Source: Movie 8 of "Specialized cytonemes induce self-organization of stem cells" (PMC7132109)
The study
The authors film single mouse embryonic stem cells (ESCs) and their thin signalling protrusions (cytonemes), near trophoblast stem cells or Wnt-coated microbeads, and test what Wnt pathway components and calcium do in them.

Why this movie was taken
It is one of a set showing the protrusions of wild-type ESCs and of ESCs lacking single Wnt pathway components. Here the cells are β-catenin knockout (βKO) ESCs, described as a conditional knockout line. The caption mentions no bead or partner cell. Images are label-free phase images from 3D hologram tomography, shown in greyscale in a single panel; there is no fluorescent marker, so grey level does not report a specific protein. The printed clock (min:s) runs from 00:00 to 04:46 over 144 frames, about 2 s apart. Scale bar 20 µm.

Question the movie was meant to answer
What do the cell body and protrusions of an ESC without β-catenin look like, and how do they behave over time?

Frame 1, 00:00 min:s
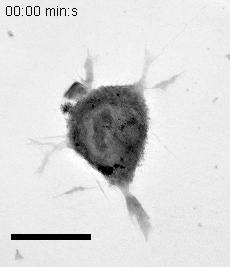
This is a single mouse ESC lacking β-catenin, attached to its substrate and probing its surroundings with protrusions, with no partner cell in view. In ESCs generally, β-catenin links cadherins to actin through α-catenin and, when Wnt engages Frizzled and LRP5/6, enters the nucleus to activate TCF/LEF targets. ESC cytonemes are thin, actin-rich extensions that can contact Wnt sources. The experiment asks whether a cell without β-catenin can still build and move such protrusions; one cell without a wild-type comparison can only show what remains possible.

Contrast here follows optical path, so thickness and dry mass. The cell body, roughly 20 by 25 µm, is thick and angular, drawn out at several corners where protrusions leave it, which suggests tension between cortex and adhesions. The paler central oval is probably the nucleus, with denser nucleolar or heterochromatin material inside; the very dense inclusions near the lower pole are probably lipid droplets.

The cell already carries several protrusions, up to about 15 µm or more: some are fine and forked, others widen into flat, lamella-like blades. Some blades look detached, probably because their connecting stalks are too thin to resolve. Losing β-catenin has therefore not abolished protrusions, but their dynamics cannot yet be judged.

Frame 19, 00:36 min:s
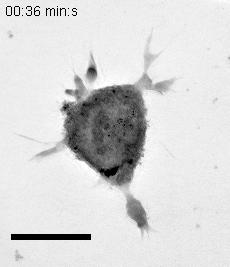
The βKO cell is rapidly remodelling its protrusions while its body holds its shape and place, so actin turnover and membrane reshaping remain fast at the periphery without β-catenin. A dense fold at the upper-left edge first rounds up, then sends out a finger by about 18–24 s and a second by 30 s, becoming paler as its mass spreads. The neighbouring protrusion first grows, its tip advancing about 2.5 µm by 00:12, then reverses: mass condenses near the tip, the tip draws back about 3 µm, and the blade gathers into a dense bulb, probably through inward actin flow, contraction, or folding away from the substrate. The lower protrusion also thickens and splays fine tips, while the upper-right ones broaden at their bases.

On the left, one branch swings several micrometres and becomes a single blade. The thin lower-left extension shrinks to a stub by 00:08, swings round, stretches out again by about 00:22, then fades by about 00:30, having retracted or lifted out of the resolved volume.

Small dense granules over the nuclear region scatter within seconds, so they are probably mobile cytoplasmic droplets or vesicles above or below the nucleus, not chromatin.

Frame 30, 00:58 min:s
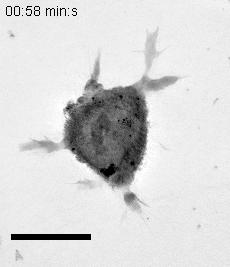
The βKO cell is now reclaiming material from some protrusions while spreading others, so growth and retraction are controlled locally and both still run within seconds. At the upper left, the dense bulb carries a tapered spike by 00:40, splayed away from a finer filament that stays upright, so one protrusion probably holds at least two separable cores. The bulb draws in beside the neighbouring fingers and breaks up into small knobs at the cell margin, while the spike survives and pivots upright, suggesting a stiff actin core on a loosely anchored base.

The lower protrusion packs into a dense bulb by 00:48, which then shrinks toward the body as its mass probably drains inward, leaving a pale fan and fine threads that resemble retraction fibres. On the left, membrane fills the fork between two branches, which merge into one broad blade. The upper-right branches also widen, probably through branched actin growth.

The lower-left extension reappears by 00:44, so its earlier fading was not lasting.

The elongated dense band in the central oval stays put. The oval's rim is traceable around it and the cell is spread, so I read the band as nucleolar or heterochromatic material of an interphase nucleus, not a metaphase plate.

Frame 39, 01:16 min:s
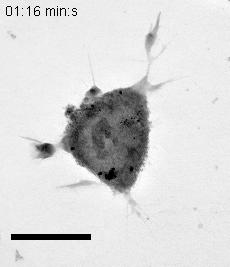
The βKO cell is now condensing broad blades into dense knots while fine spikes persist or lengthen, so blade membrane and spikes behave as separable parts. The left blade narrows by 01:04; from about 01:08 its tip withdraws and by 01:16 its mass forms a bulb near the stalk. A short spike on its edge does the opposite, swinging outward and reaching almost 4 µm farther by 01:16, near 0.3 µm/s, probably partly uncovered as membrane leaves it.

The long upper-right branch forms a similar knot, yet its tip advances almost 4 µm in two bursts, before 01:06 and after 01:12, while its neighbour thins to a strand.

The upper-left spike swings down along the cell margin by 01:04, while the finer filament is still faintly upright. The spike then swings back through 01:08 and stands near that filament by 01:10, now thinner.

The lower protrusion empties to threads, and the lower-left extension becomes a compact, then longer, spindle. The body itself has begun to creep: it and the nucleus shift about 1 µm toward the lower pole while debris on the substrate stays still. The central band looks more lobed and moves with the nucleus.

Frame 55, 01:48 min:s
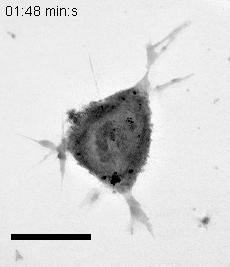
The βKO cell is redeploying material it had gathered into knots, so those knots were temporary stores, not the end of retraction. The left bulb throws out a triangular blade by 01:22 and empties into it by 01:26. The blade then folds back against the body and resolves by 01:48 into several narrow branches, probably as actin is rebuilt within the same membrane.

The lower protrusion refills from about 01:32 into a forked blade, so its threads were not just passive retraction fibres, as I suggested. Meanwhile, the upper-left knobs round up, pale and flatten into the margin by about 01:46, like retracting blebs, while the upright filament persists outside. The lower-left spindle shortens and blurs, retracting or lifting away.

In the long upper-right branch, the tip bends left at 01:38, then swings about 70° to the right within 4 s to lie near its lengthening neighbour, pivoting around the knot as that flattens. Free filopodial tips of other cells rotate at a mean of about 0.4° per second (PMC8960877), so release or passive bending is likelier than new growth or active twisting.

The body and nucleus creep roughly another micrometre toward the lower pole as the upper-left margin recedes. The oval boundary around the central band is clearer, again favouring an interphase nucleus.

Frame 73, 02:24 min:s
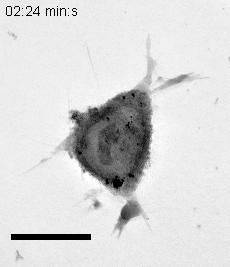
The βKO cell is again shuttling protrusion material between blades and dense bulbs, and neighbouring protrusions do so out of step, which suggests control within each protrusion. The right-hand neighbour swells into a bulb by 02:00, then spreads back into a long spindle by about 02:16. The lower protrusion instead widens, then packs its blade into a bulb by 02:18, while its forked tips keep nearly their old reach. That fits inward flow along anchored actin cores.

At the upper right, the long branch swings down about 50° around its knot between 01:58 and 02:02, then lies across its neighbour and merges with it by about 02:24. The upright spike left behind fills along a faint one already there, its tip gaining only a few micrometres after 02:06.

Of the three left branches, the upper one fades and the lowest draws into a broad base, while the middle one lengthens into the single tapered extension that remains. The lower-left extension sharpens, then frays; the round speck reaching it is probably drifting debris, not shed cytoplasm.

By 02:24 the body and nucleus have moved about 3 µm from their starting place, away from the receding upper-left margin. The upper-right corner stays put, so the cell draws out between that corner and its lower pole.

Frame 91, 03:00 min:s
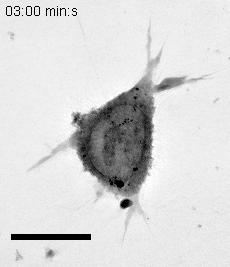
The βKO cell is now collapsing one large protrusion while extending others, so dismantling and growth still run side by side without β-catenin. The lower blade narrows into a tapered column by 02:36. Its tip then loses its hold and draws in, a short club swings sideways at 02:48, and the material rounds into a compact, roughly 3 µm ball by 02:54. That sequence suggests release of adhesion, then contraction or coiling as it lifts from the substrate. Whether the ball remains attached is unclear. Thin spikes persist or regrow at the protrusion's base, one lengthening by 03:00.

At the upper right, the upright spike advances about 4 µm fairly steadily, near 0.1 µm/s, a rate compatible with actin polymerisation, and gains a side branch. Its neighbour splits in two by 02:36, then the strands come together as one blade.

The lower-left extension withdraws or lifts away, while the speck beside it departs, supporting drifting debris. A more complete oval boundary strengthens the case for an interphase nucleus.

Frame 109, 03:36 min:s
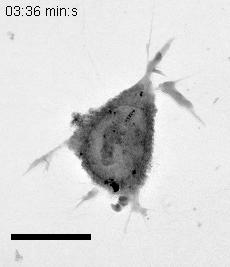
The βKO cell is unpacking the compact ball left by the collapsed lower protrusion, so that collapse was probably a temporary folding. The ball changes shape but stays compact until 03:18, then pales and opens into lobes. It stays beside the protrusion's base, which favours continued attachment, though no connection is resolved, and fragmentation remains possible.

At the upper right, the upright spike thins to a thread without losing reach, while its side branch first shortens, then from 03:18 spreads a pale blade and lengthens. Membrane and cytoplasm have probably shifted between branches. The neighbouring blade swings sharply toward the lower side after 03:24, leaving a fine filament near its old direction; that again points to pivoting around existing cores.

The lower-left extension reappears in its former place as a spindle, favouring lifting or thinning over full retraction.

The nuclear outline persists around two clearer dense lobes, probably nucleoli. Granules over it stay in a row that gradually rotates, perhaps tethered to a shared cytoskeletal track.

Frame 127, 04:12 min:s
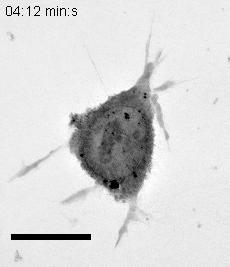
The βKO cell is taking back the remains of its collapsed lower protrusion while refilling and lengthening others, so the collapse was local and reversible. The ball's lobes shrink toward the cell margin by 03:54 and leave only small knobs, which favours continued attachment over fragmentation. Beside them, a thread fills into a tapered blade and its tip advances about 4 µm, near 0.1 µm/s, again compatible with actin polymerisation.

The left protrusion sprouts several branches, then consolidates after 04:00 into one straight spindle with longer reach, probably as membrane closes over neighbouring cores. The lower-left extension also lengthens.

At the upper right, the side branch collapses into a basal knot as the upright spike thickens, suggesting material passes between them. The neighbouring blade swings down along the body and becomes beaded by 03:54, perhaps by tension-driven pearling, then smooths; filaments remain near its old direction, and one broadens by 04:12.

The granule row gathers into a compact cluster, weakening my shared-track idea.

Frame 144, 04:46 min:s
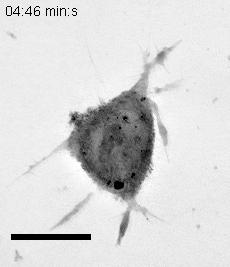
The βKO cell ends the movie still shifting its protrusions' material, with no sign that the activity is running down. At the upper right, two branches swap roles: the side branch fills and advances about 5 µm by 04:36, roughly 0.2 µm/s, while the upright spike thins and shrinks to a frayed stub. Cytoplasm and membrane probably pass between them through the shared stalk, helped by polymerisation along an existing filament. The new blade then tilts outward and packs into a spiky knot.

The left protrusion forms a bulb near its tip by 04:18, then drains to a strand as its base widens into a cone, suggesting inward flow under tension. The lower-left extension pivots toward the lower protrusion, frays, and becomes a longer spindle. The lower blade condenses while its side branch lengthens. At the upper-left margin, bare of protrusions since its knobs were absorbed, a small tuft of spikes sprouts from about 04:34.

The body and nuclear outline persist. Protrusion building and remodelling therefore continue without β-catenin in this cell. Across many cells, βKO ESCs are reported to carry more cytonemes than wild type, but shorter ones (PMC8177892); one cell cannot test that.

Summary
A single β-catenin knockout ESC continually reshapes thin protrusions around a thick body of nearly constant size. Probably, actin cores set protrusion direction and reach while membrane and cytoplasm move around them; no marker shows actin directly.

By 00:36 the cell was reshaping an upper-left fold into fingers. By 00:58 these had broken into knobs, later absorbed (01:48), while the left fork filled into one blade. The left blade collapsed into a bulb by 01:16, then reopened by 01:26. The lower protrusion bunched by 00:48, emptied to threads, refilled from 01:32, bunched again by 02:18 and collapsed into a compact ball by 02:54. The ball paled from 03:18, split into lobes by 03:32 and shrank to small knobs at the cell margin by 03:54, while a neighbouring thread became a blade. At the upper right, branches repeatedly swung, thickened and thinned; some tips advanced at 0.1–0.2 µm/s, above the mean of about 0.07 µm/s reported for growing filopodia in another cell type (PMC6689027). Between about 01:00 and 02:30 the body and nucleus crept about 3 µm toward the lower pole, then stopped. At 04:46 protrusions still left several sites.

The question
The movie answers the descriptive question clearly for this one cell. Its body is angular, about 20 by 25 µm, with a probable interphase nucleus. At any time it has roughly five or six main protrusions, many 10–18 µm long, either threads, forks, spindles or broad blades (00:00, 00:58, 04:46). They extend, collapse, branch and pivot within seconds to tens of seconds (01:10–01:26, 02:36–03:00, 03:18–03:54, 04:12–04:36).

This cell therefore makes and moves protrusions without β-catenin. The companion wild-type movie shows one spindle-shaped ESC with two long polar extensions, small forked tips and slower remodelling, without the repeated bulbs seen here; with one cell each, that difference could be individual variation. Across many cells, βKO cytonemes are reported as shorter but more numerous than wild type (PMC8177892). This movie has no Wnt source or replicate, knockout completeness cannot be checked, and plakoglobin may cover part of β-catenin's adhesion role in such cells (PMC3897734).

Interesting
First, blades bunch into bulbs and reopen while some fine tips keep or extend their reach, and neighbours do so out of step (01:10–01:26, 02:00–02:18). Each protrusion may balance local contraction against an anchored core. I am confident of the cycling, less of the cause. Image LifeAct with a membrane marker, then inhibit myosin II or Arp2/3.

Second, protrusions may help position the body. As the upper-left protrusion is lost, that margin recedes 3–4 µm, the nucleus moves about as far, and the upper-right corner stays put, so the cell draws out (01:00 to 02:30). The displacement is clear; that lost tension caused it is a guess, since cause and effect could be reversed. Cut single protrusions by laser and measure recoil, with an adhesion marker.

Third, branches can swing about 50–70° within 4 s (01:38–01:42, 01:58–02:02), far faster than the mean of about 0.4° per second for free filopodial tips in other cells (PMC8960877). Sudden release of a stuck tip or passive drift may explain this; confidence is low. Image substrate contact by TIRF and repeat under controlled flow.

